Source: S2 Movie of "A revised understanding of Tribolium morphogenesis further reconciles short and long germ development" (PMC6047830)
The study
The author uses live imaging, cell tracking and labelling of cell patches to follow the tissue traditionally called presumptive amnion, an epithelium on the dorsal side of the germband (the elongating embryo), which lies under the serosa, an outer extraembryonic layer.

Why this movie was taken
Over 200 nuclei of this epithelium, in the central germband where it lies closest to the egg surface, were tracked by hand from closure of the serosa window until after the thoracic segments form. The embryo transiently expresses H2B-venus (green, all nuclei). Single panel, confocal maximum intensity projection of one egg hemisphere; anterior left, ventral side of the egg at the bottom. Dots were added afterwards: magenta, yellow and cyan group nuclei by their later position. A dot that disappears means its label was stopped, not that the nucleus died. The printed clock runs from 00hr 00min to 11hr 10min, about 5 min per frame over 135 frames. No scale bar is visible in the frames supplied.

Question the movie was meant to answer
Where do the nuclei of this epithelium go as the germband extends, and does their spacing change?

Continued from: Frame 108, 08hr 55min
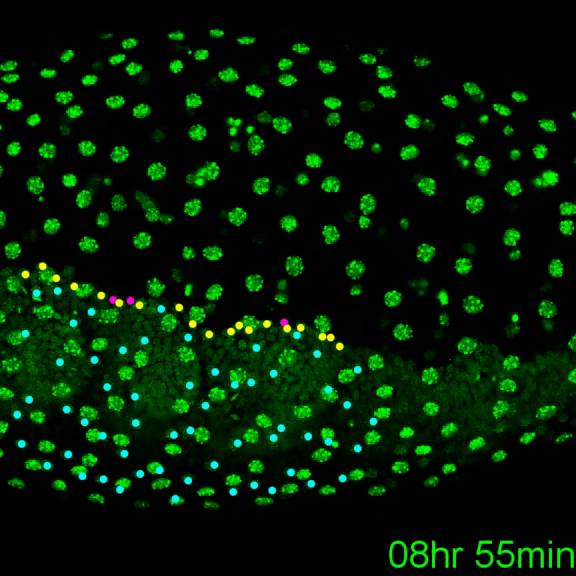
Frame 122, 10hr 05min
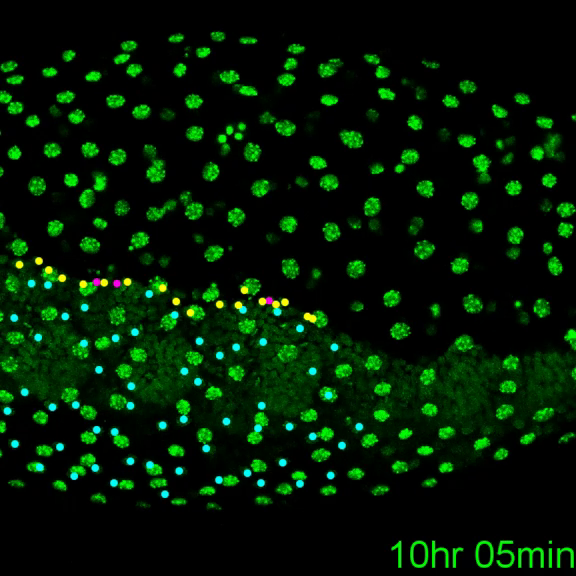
The dorsal epithelium keeps stretching crosswise, most strongly from mid-length backward. Upper cyan nuclei move outward about three times as far as the most ventral ones, widening the cyan field by roughly 10% centrally and 15% or more posteriorly, but barely at its anterior end. The tracked field slips anteriorly and does not lengthen, so midline cells are probably flattening or being pulled sideways.

The rim advances in steps, by 09:05 and at 09:40–09:55, but central cyan nuclei keep approaching it in between. Several now sit just behind or among the yellow ones. Flow toward a paused edge fits cells being drawn into the bend at the margin. However, the crowded segmental blocks beneath also shift outward, so some shared roll is likely. All three magenta labels persist and only one or two yellow ones are missing, perhaps through overlap, so turning under is slow and not visible beyond the edge in this movie.

Bar-shaped chromatin figures become more frequent in the blocks from about 09:00, suggesting renewed ectodermal mitosis.

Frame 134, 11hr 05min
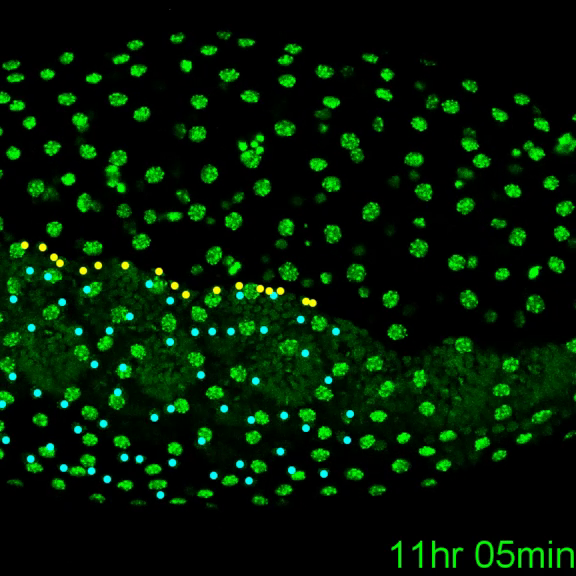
The dorsal epithelium makes another stepwise flow over the lateral margin, and the last of its outer cells are lost from view there. The rim advances by 10:35, sags slightly until 10:55, then advances again beneath a stationary serosa. Two of the three remaining magenta labels end by 10:25 and the last by 11:05, leaving yellow nuclei nearly single file on the rim and only cyan ones across the open face. The groups were assigned by later position, so this sorting is partly built in. Even so, staggered loss at a continually replenished edge fits lateral cells turning into the ectodermal layer. Their arrival is not visible here, but in companion tracking of the same embryo (S3 movie) the nuclei that turned first now lie deep within a segmental block.

Upper central cyan nuclei again outrun the ventral ones, widening the field by about 5–7% without clear lengthening, and some neighbours visibly separate. The cells left behind are probably flattening into true amnion. Bar-shaped chromatin figures in the segmental blocks, including clusters around 10:35–10:55, suggest continued ectodermal mitosis.

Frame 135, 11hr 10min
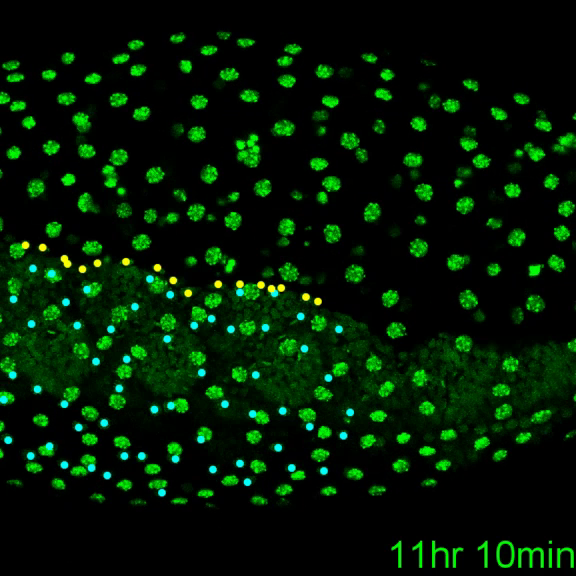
The dorsal epithelium is still flowing toward its lateral margin as the movie ends, with no further loss at the edge. In these five minutes the yellow rim and most upper cyan nuclei shift slightly outward beneath a stationary serosa, while many of the most ventral cyan nuclei barely move. That continues the crosswise stretching. Movement is uneven between neighbours: two central cyan nuclei break out of a straight row, one moving outward about twice as far as the other and the rest hardly at all. This suggests local cell stretching or rearrangement within the sheet, though one step could include error in dot placement.

All yellow labels persist, and a few bar-shaped chromatin figures remain in the segmental blocks. Over the whole record, the initially crowded lateral cells have left the visible face and the widely spaced midline cells remain, probably as amnion. Companion tracking of a line of nuclei in this same embryo (S3 movie) supports the inferred route: the outermost nuclei turn under first and end farthest from the rim within a segmental block, while cyan-labelled midline nuclei stay on the open face. Fate markers or later staging would be needed to confirm which tissues the two populations form.

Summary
The germband elongates beneath a nearly stationary serosa while its dorsal epithelium shears, spreads and flows around the lateral margin. The tissue moves in pulses, strongest before about 01:05 as cyan cells near the midline spread apart. By 02:35 the whole embryo has shifted toward the ventral side of the egg, probably largely by rolling. Roughly 120 magenta labels fall to about 65 by 01:15 and about 35 by 02:35.

After 02:35 the flow reverses toward the tracked margin. Only nine magenta labels remain at 06:20 and none by 11:05, while yellow nuclei come to form the rim. Midline spreading runs along both axes until about 05:30, then mainly crosswise. Clefts between blocks of crowded nuclei, probably thoracic segments, appear from about 06:45 and are deep by 08:55.

The simplest model is that lateral cells turn around the margin into ectoderm while midline cells flatten into amnion. Posterior tissue supplies most of the elongation.

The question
The movie answers this partly for destination and clearly for spacing. Lateral nuclei move to the margin and are lost from view, most yellow nuclei (17 of 20) end on it, and 58 of 59 cyan nuclei keep their labels on the open face (00:00, 02:35, 06:20, 11:10). Flow toward a paused or oppositely moving rim (06:20, 10:05) argues against roll alone. No nucleus is seen beyond the edge here, and the groups were assigned by later position. Companion tracking of a line of nuclei in this same embryo (S3 movie) fills that gap: outer nuclei reach the rim, pass inside it from about 01:05, and end deep in a segmental block, while cyan ones stay behind. Ectodermal fate is still inferred from position.

Cyan spacing increases: between 00:00 and 11:10 the projected field becomes more than twice as wide (about 2.7-fold) and a quarter longer, and nearest-neighbour distance nearly doubles. Curvature affects the amount, and flattening is inferred without membranes.

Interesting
Margin loss has two phases. Most magenta labels end by 02:35, during the ventral shift; later losses are slower and accompany outward flow. True turning contributes from the start, because nuclei in the companion movie are already inside the rim by 01:05, and label loss pauses at 01:35–01:50 although the ventral shift continues. How much rolling speeds early loss is open. Photoconverted patches imaged from several angles would separate these.

The germband moves in pulses, sometimes with a bright cluster, probably in yolk, swinging in step (03:30, 06:20). Contraction of yolk or embryo could drive both. The pulses are clear, the coupling tentative. Tracking yolk particles alongside myosin, then locally inhibiting contractility, would test which leads.

Bar-shaped chromatin figures are frequent from about 04:50 to 06:45, clustering posteriorly until about 05:55 and centrally around 06:30, scarce from about 07:00 to 08:50, then frequent again in the segmental blocks. Tracked cyan labels never increase in number, whereas most turned nuclei in the companion movie appear as pairs, presumably daughters, by 07:35. Division may therefore be concentrated in the ectoderm while the overlying sheet spreads with little division; in other work the amnion divides only modestly during extension before entering the endocycle (PMC11274815). Confidence is moderate, because layers are unresolved. Phospho-histone H3 staining with optical sections would locate the divisions, and blocking mitosis would test their role.

